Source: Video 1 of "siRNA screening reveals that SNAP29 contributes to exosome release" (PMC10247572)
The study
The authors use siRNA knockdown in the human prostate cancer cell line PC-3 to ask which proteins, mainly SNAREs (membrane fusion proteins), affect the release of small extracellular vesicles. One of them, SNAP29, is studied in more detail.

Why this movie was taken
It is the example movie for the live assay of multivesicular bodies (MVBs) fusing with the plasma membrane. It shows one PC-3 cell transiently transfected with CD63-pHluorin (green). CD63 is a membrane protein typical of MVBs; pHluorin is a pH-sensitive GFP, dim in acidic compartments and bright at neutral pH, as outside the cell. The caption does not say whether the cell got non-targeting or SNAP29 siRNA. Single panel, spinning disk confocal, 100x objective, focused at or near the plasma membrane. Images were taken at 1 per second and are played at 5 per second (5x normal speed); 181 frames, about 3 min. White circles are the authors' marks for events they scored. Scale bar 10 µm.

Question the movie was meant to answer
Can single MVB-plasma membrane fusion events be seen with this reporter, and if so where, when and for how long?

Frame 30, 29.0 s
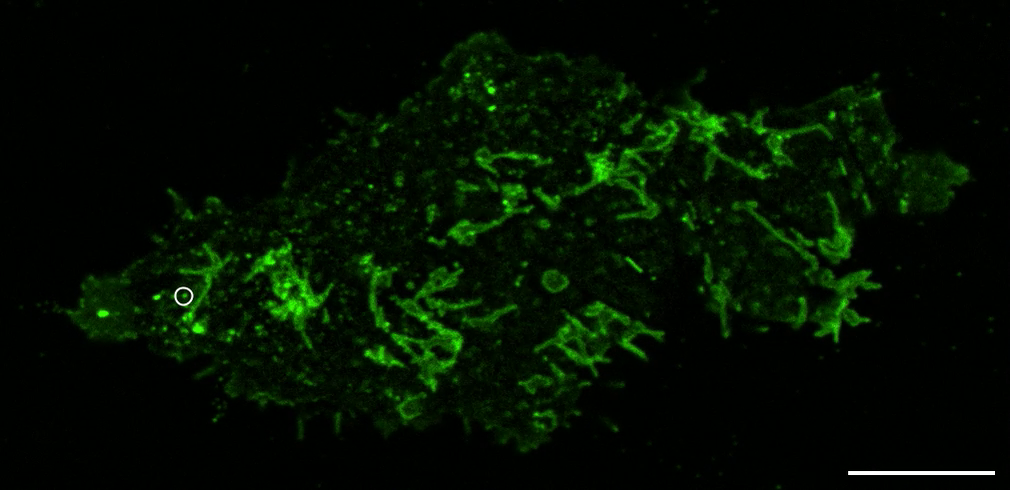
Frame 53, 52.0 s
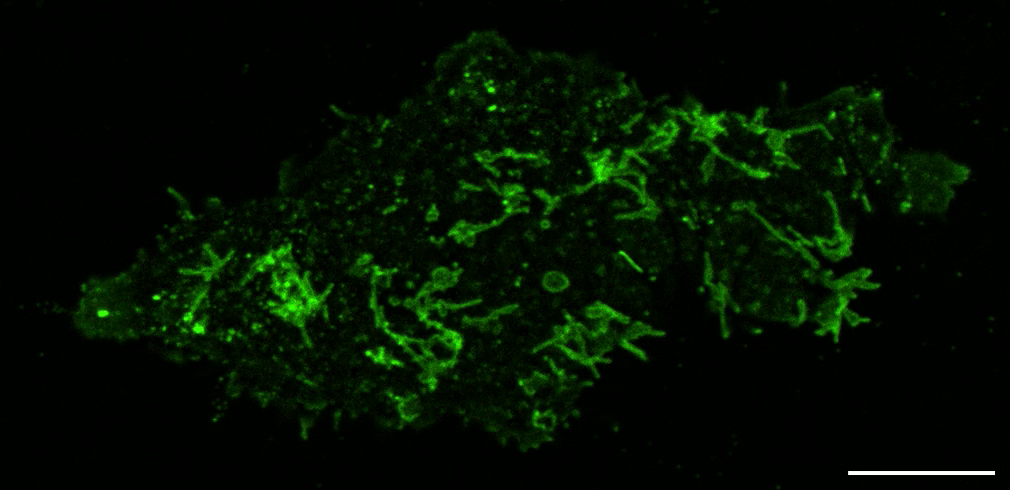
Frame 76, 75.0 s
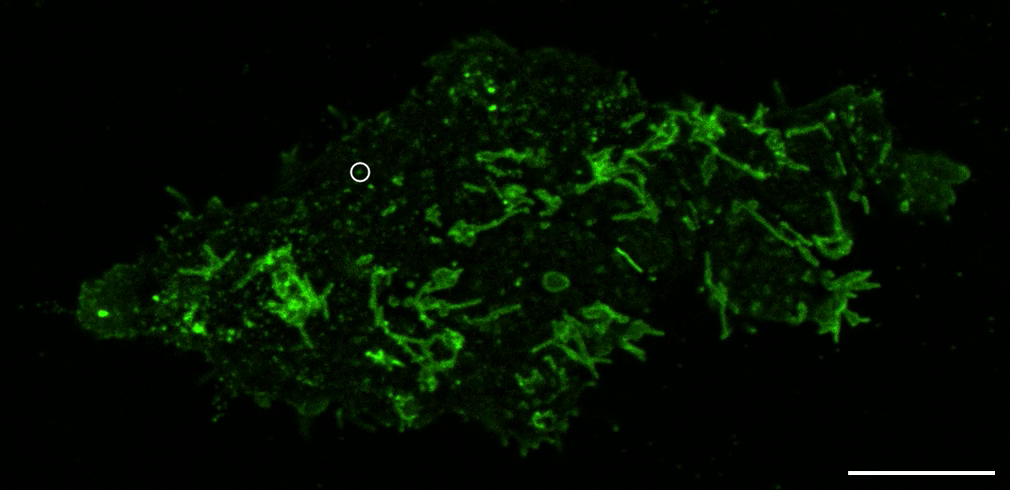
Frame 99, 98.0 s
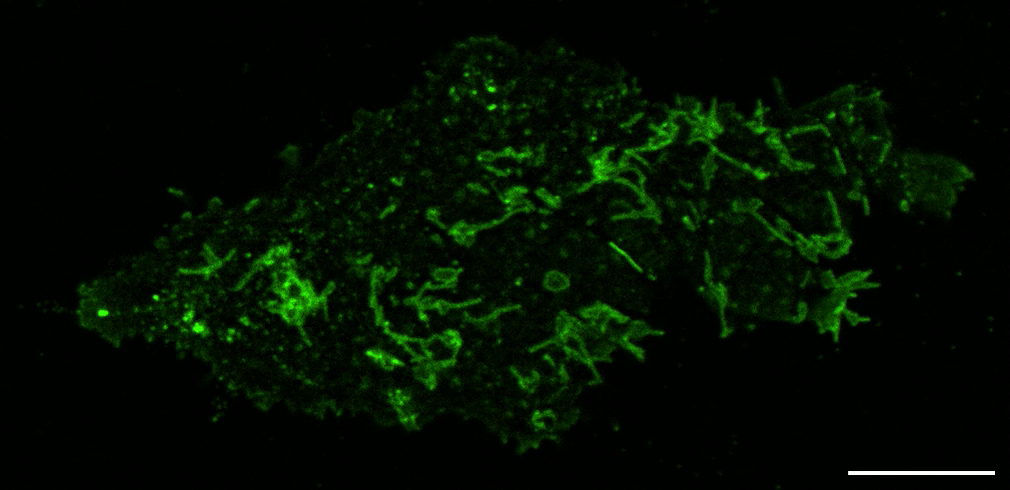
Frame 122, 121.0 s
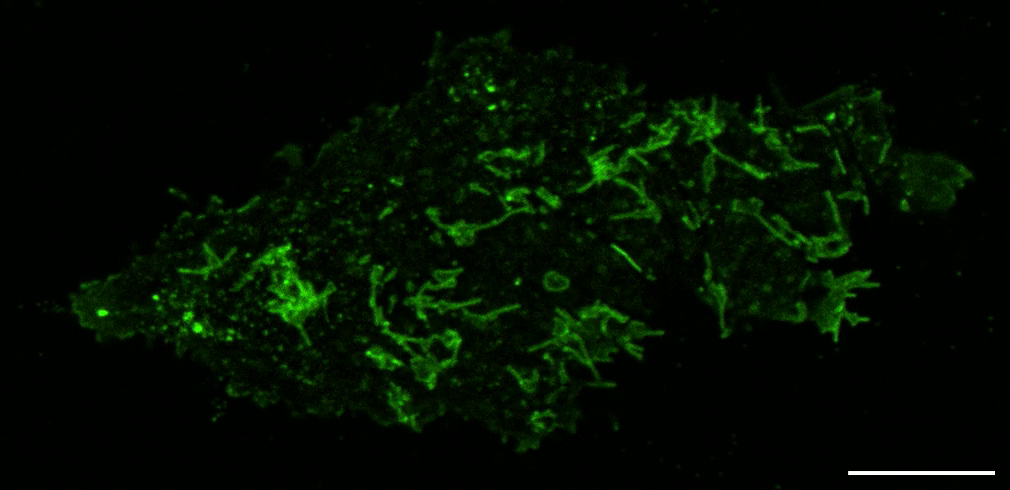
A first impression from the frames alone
A stationary punctum brightens slowly for over 20 s before the abrupt flash. Seen: the spot is faintly present at 52 s, gains about half again by 75 s, then jumps about 2.7-fold in one second at 76 s without moving. Inference: a docked MVB could be losing acidity before fusion, for example through reduced proton pumping or a tiny flickering pore that admits protons slowly before dilating. That would make the pre-flash rise a readout of priming. An approach toward the focal plane, or a neutral vesicle beside an acidic MVB, could mimic it.

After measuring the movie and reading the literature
Faint spot slides in before flash; slow rise unproven
At one of three marked release sites a dim spot slides about 0.3 micrometres into place and later flashes about 2.5-fold brighter within one second, but once its movement is followed it brightens only in the last few seconds, and the movie cannot say whether that is falling acidity or a change in depth.

The test that would decide the matter, a second tag that ignores pH, cannot be run here: one movie, one cell, one colour, one plane. Everything below rests on three marked events.

When a multivesicular body fuses with the cell surface, CD63-pHluorin should brighten almost at once. The first reader saw a still spot at the third site brighten for over 20 s beforehand, possibly a lumen slowly losing acid.

The flash is real: amplitude 79 to 194 in one second, with a dim spot there before. The endpoints hold too, 1.4-fold between frames 53 and 76. But the spot is not still. It appears around frame 40 and slides about 5 pixels, roughly 0.3 µm, settling near frame 60 while a neighbour stays put. In a fixed circle, a constant spot on that path would give most of the early climb. Followed as it moves, the spot shows no trend through frames 46-72.

Some measurements go against a pure movement account. Over frames 53-76 movement gives about 1.2-fold of the 1.5-fold seen in the fixed circle, and the tracked slope is positive (p=0.03) because of the last few seconds, which are 1.3-fold brighter. Depending on the baseline, 5 of 113 or 11 of 118 similar puncta do as much. This is suggestive, and the window was picked afterwards.

Site 2 is the better case. Its tracked spot grows about fivefold over 20 s, drifting two pixels, before a twofold step; 0 of 196 matched puncta grew so much. Site 1 has an unsteady spot for about 7 s. So 3 of 3 events have a dim spot beforehand and 1 of 3 a steady 20-s rise. A vesicle rising into the optical section could give the same curve, although the site-3 spot does not narrow as it brightens.

My reading, an inference, is that a dim CD63 compartment arrives, waits and fuses. After the flash the signal falls below its earlier level, against an unrelated neutral neighbour; a roughly 75 nm offset of the flash keeps that rival alive. Early acidity loss is neither shown nor excluded.

Fig. 9A shows this cell, and Fig. 9C, very probably site 1, displays the faint spot before the peak without comment in the text read. Fig. 8 and the supplement add no live data. The nearest opened paper attributes pre-fusion brightening of pHmScarlet to docking. What remains new is that this green CD63 reporter is visible before three fusions in one cell, with cause unknown.

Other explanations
(1) Slow loss of acidity before fusion. For: late 1.3-fold rise in place at site 3; 20-s tracked rise at site 2, 0/196 controls. Against: no tracked trend in frames 46-72 at site 3; site 1 unsteady; no pH-insensitive channel. About 15%.
(2) Axial approach to the focal plane. For: gradual emergence at site 2, appearance from nothing at site 3. Against: at site 3 fitted width does not narrow, it goes from 1.73 (frames 53-56) to 1.97 px (73-76), a weak test in confocal; other puncta at site 2's brightness did not emerge likewise. About 40% for the late rise at site 3, about 60% for site 2.
(3) Separate neutral compartment beside a hidden acidic MVB. For: flash increment centred about 1.1 px (roughly 75 nm) from the pre-flash spot. Against: the spot's own centre wanders about 0.6 px; afterwards signal falls below the old level (integrated 382 at frames 105-112 against 1284-1852 before). About 25%.
(4) Ordinary fluctuation. Matched by 4-9% of controls for the late rise, 10-12% for the frame 53-76 slope. About 30% for site 3; it does not explain site 2.
(5) Unrelated bystander. Chance 0.15, 0.08, 0.02; unlikely at all three, possible at one. Rivals overlap, so figures need not sum to one.

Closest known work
Nearest: PMC7930027 (opened by passages), pHmScarlet: fluorescence increase before fusion attributed to vesicle docking, tested with two-colour pairs; states SEP is almost invisible then. Same: pre-fusion rise, then flash. Differs: VAMP2-type vesicles in INS-1 cells. Left as new: a SEP-type CD63 reporter visible beforehand at three events in one PC-3 cell, cause unknown.
PMC10497535 (opened): neutral CD63-mOrange carriers entering the TIRF field raise the signal with movement. Differs: described as without fusion.
PMC7190671 (opened): dual-colour CD63 reporter follows MVB docking before fusion. Differs: red channel, 10-s intervals.
PMC11605659 (opened): docking, undocking and visiting CD63+ compartments in islet cells. Differs: no slow pre-flash pH-reporter rise in passages read.
PMC5839777 (opened): original assay; sudden rise; warns about acidic MVBs fusing with adjacent neutral vesicles. 
PMC6080937 (opened): CD63-pHluorin brightening after Ca2+; no slow pre-rise in passages read. 
PMC8919340 (opened): less acidic MVBs favour secretion; no single-event pre-flash trace in passages read.

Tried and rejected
First site-3 trace and first site-2 trace locked on to the authors' ring; discarded and redone. Global focus, drift, saturation and codec refresh rejected as causes of the pre-flash signal. My earlier statement that the 20-s rise was essentially all movement was too strong and is narrowed: frames 53-76 retain a positive tracked slope. Untargeted step search recovered sites 1 and 3 among 142 candidates; not site 2 in the listed top 25, and not used to count fusions. Control puncta at site 2 can be confused with neighbours when dim, which would understate their growth, so 0/196 is approximate. ExoJ paper not found. No direct match for partial neutralisation in MVB fusion.

